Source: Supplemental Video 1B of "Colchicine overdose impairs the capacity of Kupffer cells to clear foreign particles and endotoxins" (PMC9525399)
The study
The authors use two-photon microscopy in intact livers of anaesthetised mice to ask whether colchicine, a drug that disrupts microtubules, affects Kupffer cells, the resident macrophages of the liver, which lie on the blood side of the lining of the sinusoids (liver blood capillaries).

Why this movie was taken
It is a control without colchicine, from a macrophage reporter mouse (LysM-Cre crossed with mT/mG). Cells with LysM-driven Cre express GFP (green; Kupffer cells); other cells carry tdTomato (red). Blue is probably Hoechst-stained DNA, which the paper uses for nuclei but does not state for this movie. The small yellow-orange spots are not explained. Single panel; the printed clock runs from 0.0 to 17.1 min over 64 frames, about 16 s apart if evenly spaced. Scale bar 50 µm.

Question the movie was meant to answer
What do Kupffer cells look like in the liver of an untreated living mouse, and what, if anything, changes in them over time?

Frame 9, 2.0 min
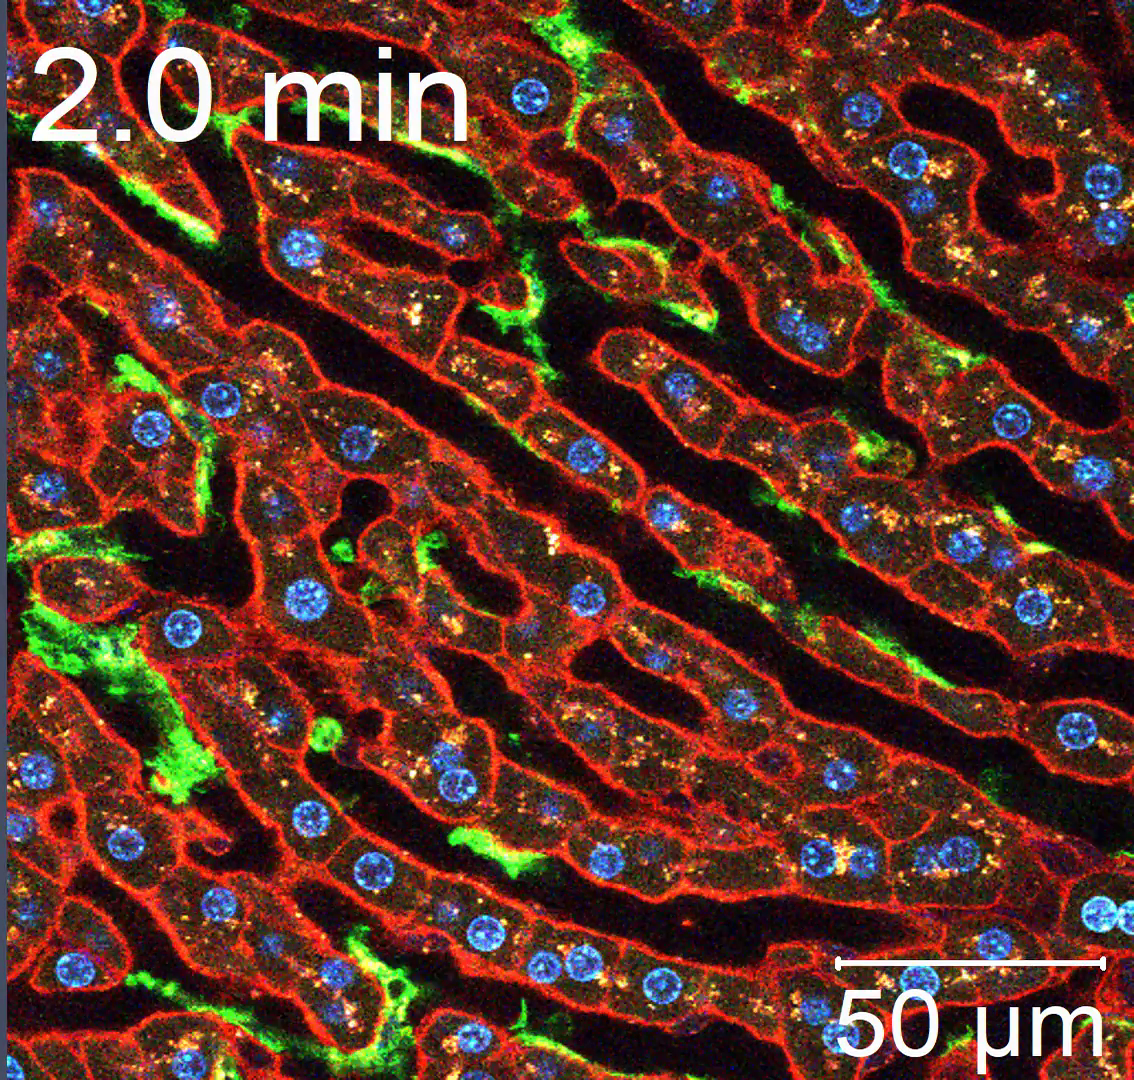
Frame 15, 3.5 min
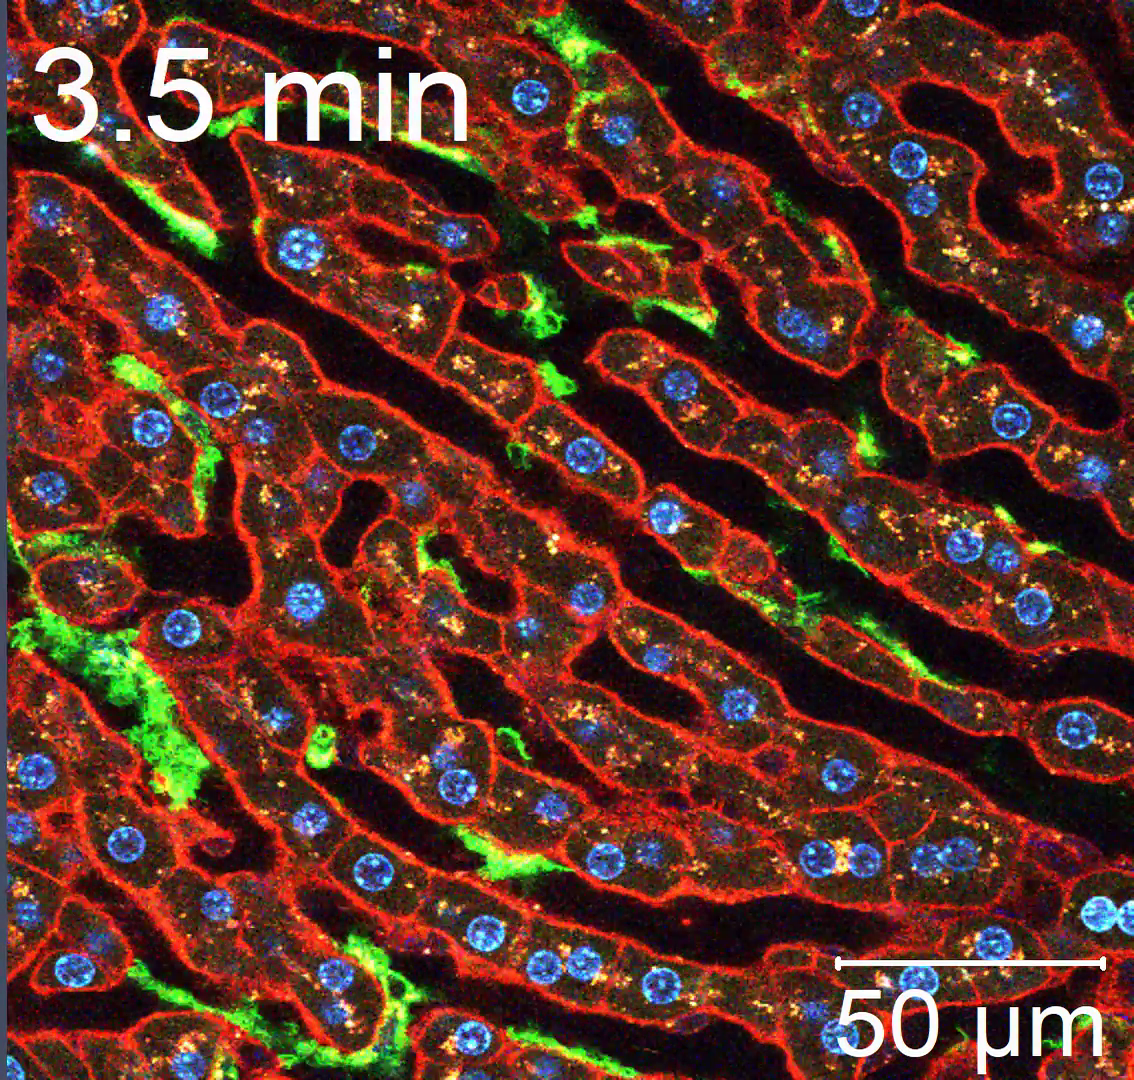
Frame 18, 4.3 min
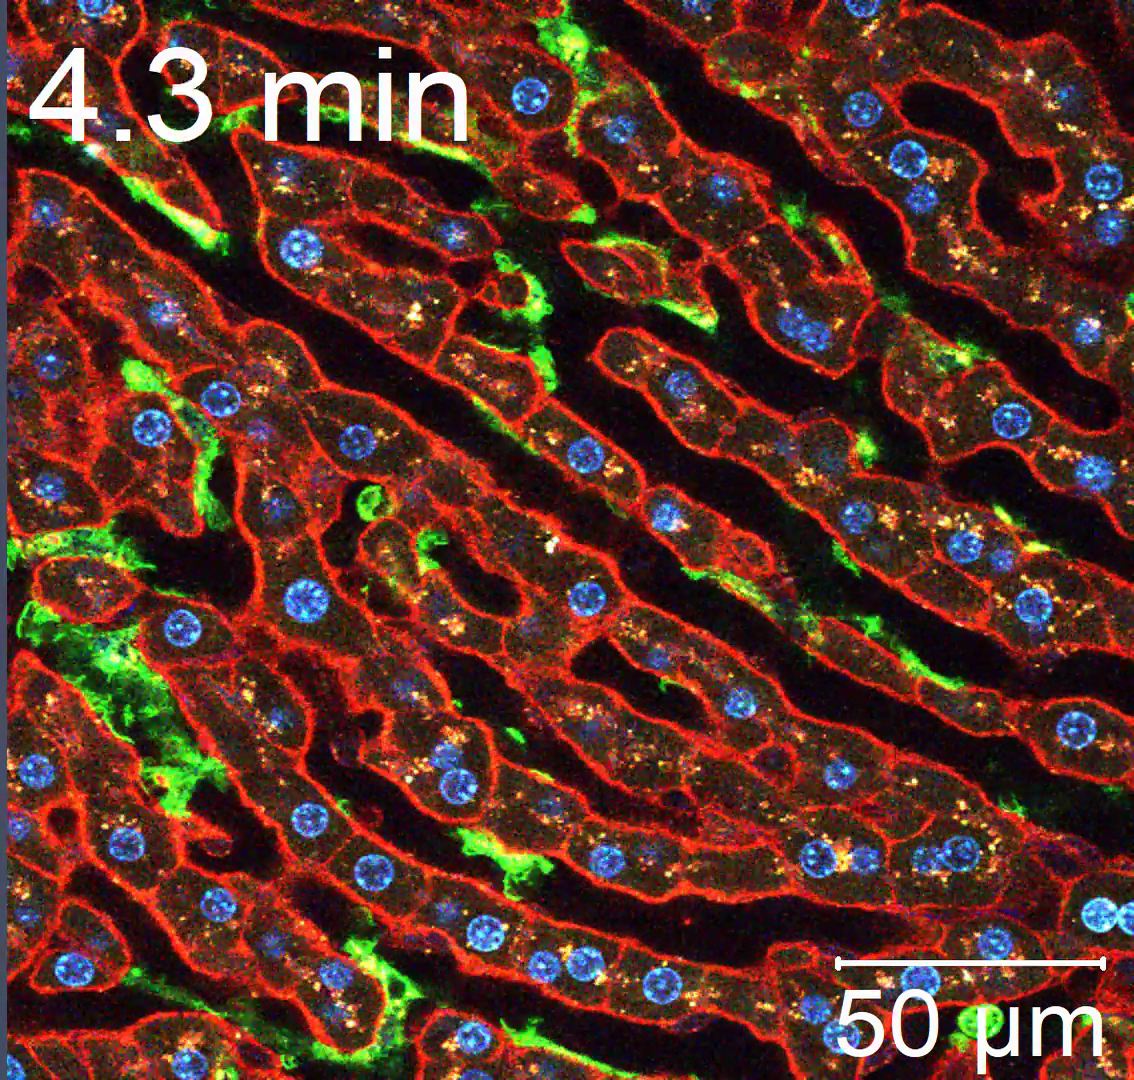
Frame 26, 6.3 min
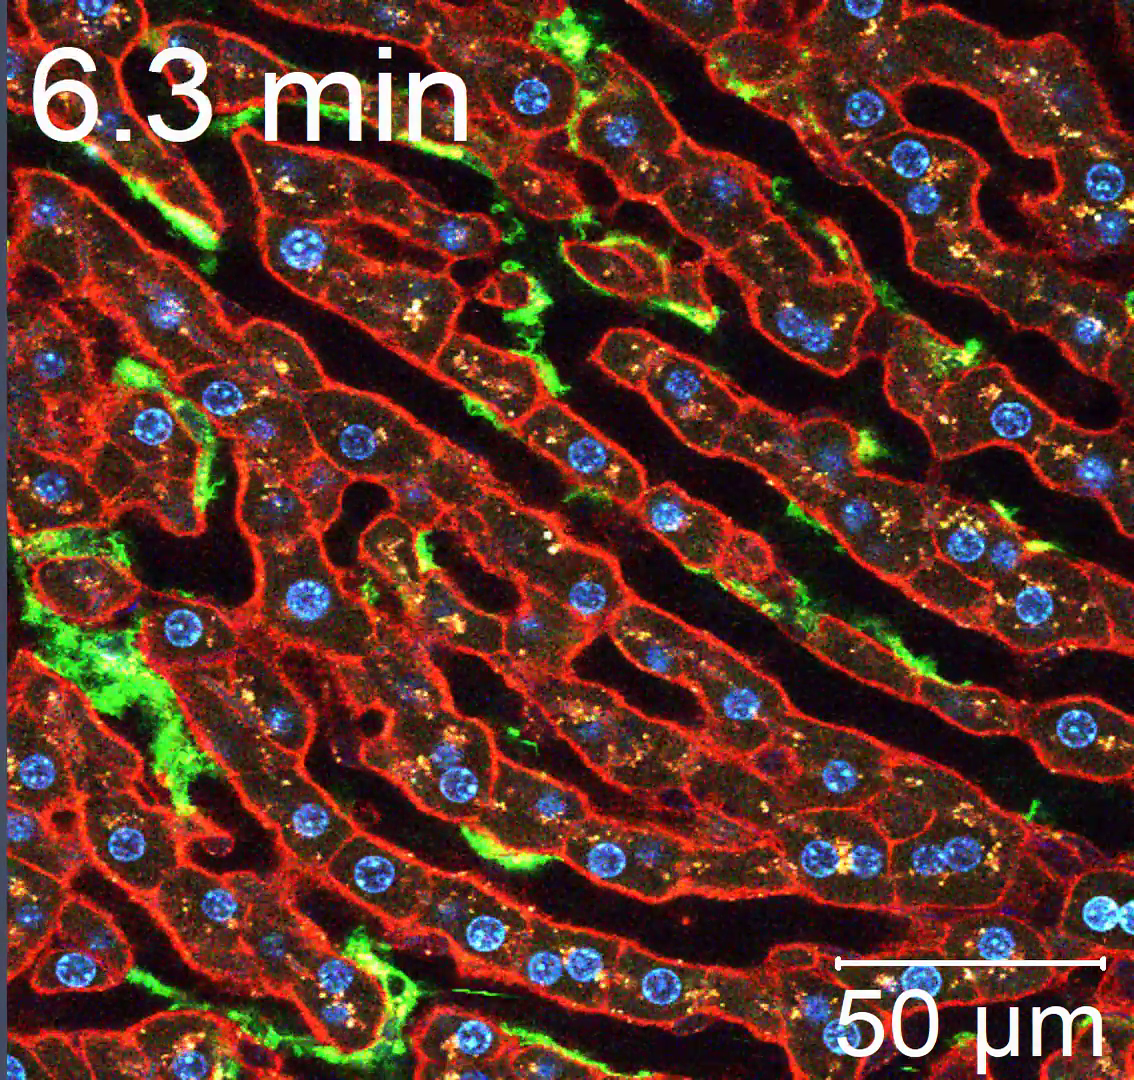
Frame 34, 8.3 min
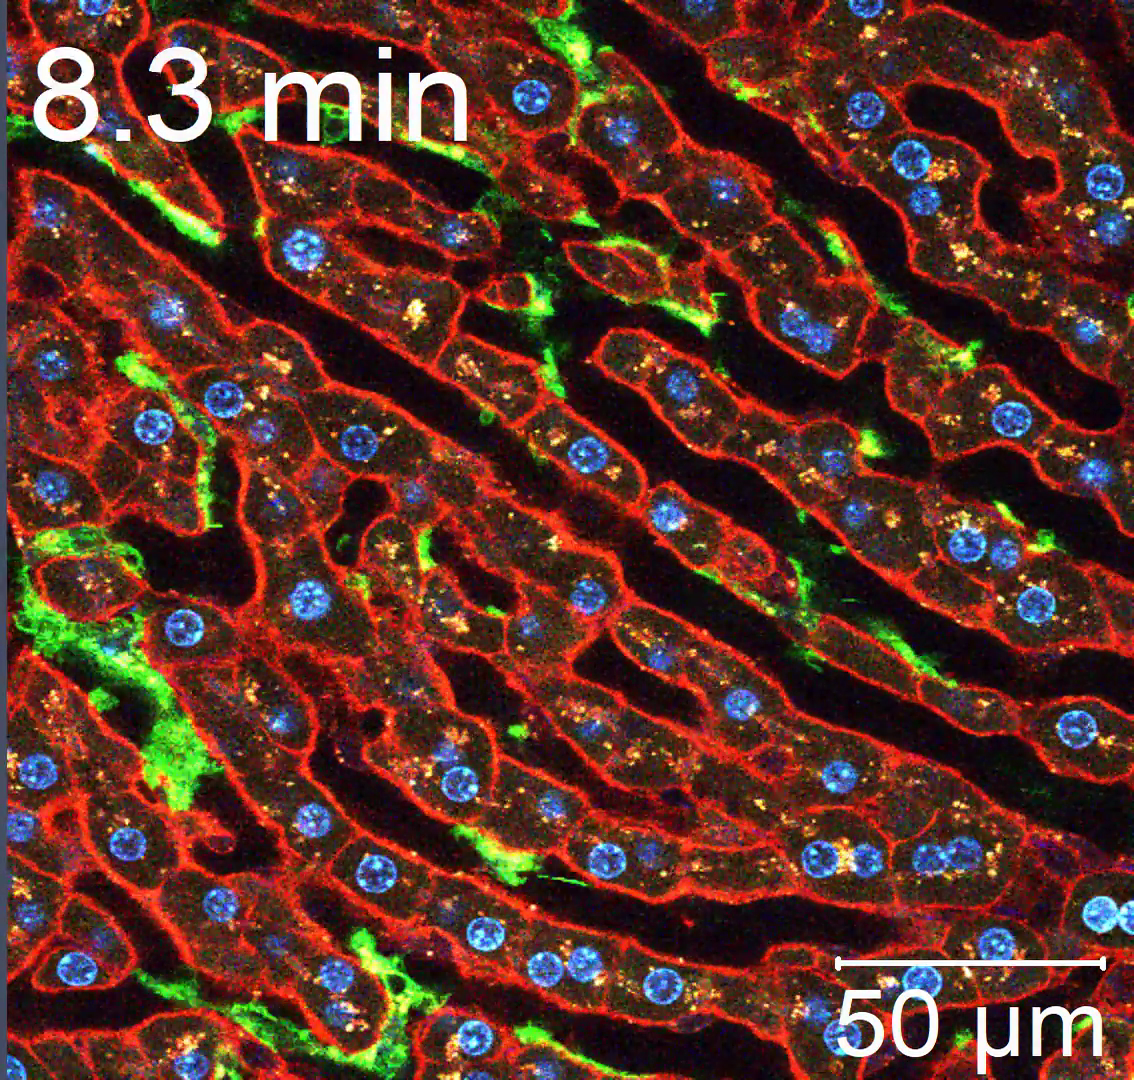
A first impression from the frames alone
A second stopping site that holds GFP-positive and tdTomato-outlined cells in turn, possibly over a Kupffer process just out of plane. Seen: a compact GFP body lies here at about 1.3-1.8 min. A dim GFP body is about 10 µm down the vessel from the vanished ring at 4.0 min. A tdTomato-outlined round body is here at 5.8-7.5 min, and a GFP-outlined cell with a tdTomato-outlined one beside it at 10.8-11.3 min. When the plane shifts, a wall-bound GFP tuft appears at nearly the same place (12.3-17.1 min). Inference: a Kupffer process above or below the early plane may catch or slow passing cells of both lineages. The 4.0 min body also offers a shorter route for the lost ring than the 45 µm jump in the notes. Alternatives are a local narrowing, chance, or several nearby sites merged by eye.

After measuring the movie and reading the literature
Blood cells linger near a moving macrophage arm
At one spot on a liver capillary wall a moving green arm, probably of a macrophage, is in view from the start of the film and a few round bodies pass or linger near it, one of them for about four minutes, but tests did not show that the arm holds them.

The tests that the catching idea needs came out against it or inconclusive, and the decisive ones (flow, depth, markers, depletion) cannot be run on this file. What remains is a moving green arm on a capillary wall and one long stop beside it.

Kupffer cells, the liver's resident macrophages, reach arms into the blood. The first reader saw bodies stopping in turn at one place and guessed at an arm just out of focus. After registration, the bodies are real but differ. One GFP body lingers four frames and is somewhat bluer than its neighbours in three. One is seen in a single frame. A GFP and tdTomato pair moves 3-5 µm along the wall in frames 44-46, so it passes slowly. Only a tdTomato-outlined body makes a long stop: 16 frames, about four minutes, steady within 0.9 µm in 12 of them. It lies 6.3 µm from the first body, about one cell diameter.

The arm is firmer than the first reader thought. Wall GFP is already in the plane in frame 1 and recurs on one short stretch, in up to 18 of 38 early frames per bin, while 12 of 16 lower-wall bins show 0-1; the neighbouring Kupffer cell scores 38 of 38 by the same measure. When the plane shifts it becomes a continuous tuft that makes loops; the frame-27 'ring' is probably one. That it belongs to a Kupffer cell is inferred.

Does it hold cells? The tdTomato body was displaced in 0 of 7 frames with contact and in 4 of 9 without, which is not significant and changes with the threshold; it also held its place in five frames without contact. The arm was no more often in view during the stop (10 of 16 frames) than outside it (13 of 23). Bodies lie nearer the arm than chance (p about 0.01), but the site was picked afterwards, and their spread gives p=0.04-0.13. The vessel narrows to 4.5 µm just upstream and widens to 8 µm here, so flow alone may slow cells (all). A field-wide test placed the long stop no closer to GFP than typical lumen. The two other movies opened show no blood-cell outlines.

The source paper reports motile protrusions that catch particles. The nearest review describes scanning arms and arrest of lymphocytes and platelets on Kupffer cells. What is left is a single case in an untreated mouse, cause unknown. Fast z-stacks with leukocyte, endothelial and flow markers would be needed.

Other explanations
1. Flow geometry, about 30%. FOR: lumen width narrows to 4.5 µm about 6 µm upstream of the tuft and widens to 8 µm at the site, so cells may slow where it widens. AGAINST: no flow measurement; a narrowing at the site itself is excluded.
2. Chance or merged sites, about 30%. FOR: the site was chosen after seeing the bodies; spread of A, B, C, E against uniform positions gives p=0.04-0.13 depending on the frame used for E, and 0.09-0.29 when A or B is dropped. AGAINST: mean distance to the tuft gives p=0.007-0.018 (0.03-0.08 with A or B dropped), uncorrected; GFP bodies alone gave spread p=0.02 and distance p=0.002, also post hoc.
3. Ordinary endothelial adhesion or crawling without the process, about 20%. FOR: the E/F pair moves along the wall; not separable without markers.
These three and process-catching (20%) are the competing causes. Separate identity questions:
4. E is a loop of the process, about 35%; a crawling LysM+ leukocyte about 65%. FOR loop: tuft loops in frames 60-64 look alike. FOR cell: E moves 5 µm while the tuft stays.
5. A is debris, a platelet clump or a particle, about 25%. FOR: excess blue in 3 of 4 frames. AGAINST: frame 5 is ordinary, and its red matches a Kupffer cell; all green is saturated.
6. Focus artefact for the early process, about 5%: the plane shifts after about frame 44, but the process is seen before.

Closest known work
Nearest: PMC7527534 (opened, keyword passages), review: Kupffer protrusions scan back and forth; iNKT cells patrol and become arrested abutting bacteria-laden Kupffer cells; OT-II T cells are arrested by antigen-loaded Kupffer cells; aged platelets are trapped. Same: cells stopping on Kupffer cells. Differs: antigen, infection or ageing. It lists LysM-GFP-high cells as almost exclusively neutrophils (a different reporter). Left as new: only one roughly 4-min stop of a tdTomato cell by a GFP process in an untreated mouse.
PMC9525399 (opened, passages): this movie; motile protrusions catching particles, not cells.
PMC13722319 (opened, passages): review; luminal processes, slow discontinuous flow, neutrophils round infected Kupffer cells.
PMC7797696 (opened, passages): iNKT-Kupffer clusters in steatohepatitis, with random iNKT movement in sinusoids in the basal state.
PMC2409446 (opened): leukocytes washed out of normal rat sinusoids; no live imaging.
The search covered open titles and abstracts only.

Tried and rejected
Contact against displacement, and process presence against C's stay: neither significant. Field-wide luminal events: recovered C (frames 17-33, 6.9 µm from frequent GFP, 68th percentile of random lumen, so not close) but mixed cells with protrusions, so it does not settle clustering. The distance of C in a check (6.8 µm) used a hand-set centre; the measured centroid gives 5.8 µm. Thresholding for frames 25-26 (GFP) and 47 (GFP) returned values at the nearby nucleus and were dropped. Hoechst could not separate leukocytes from processes: blue 42-50 in the ring cell, 22-25 in E, 20 in C, 153 in a hepatocyte nucleus. The shorter route for the lost ring (frame 17 body) is possible but untestable at 15 s.

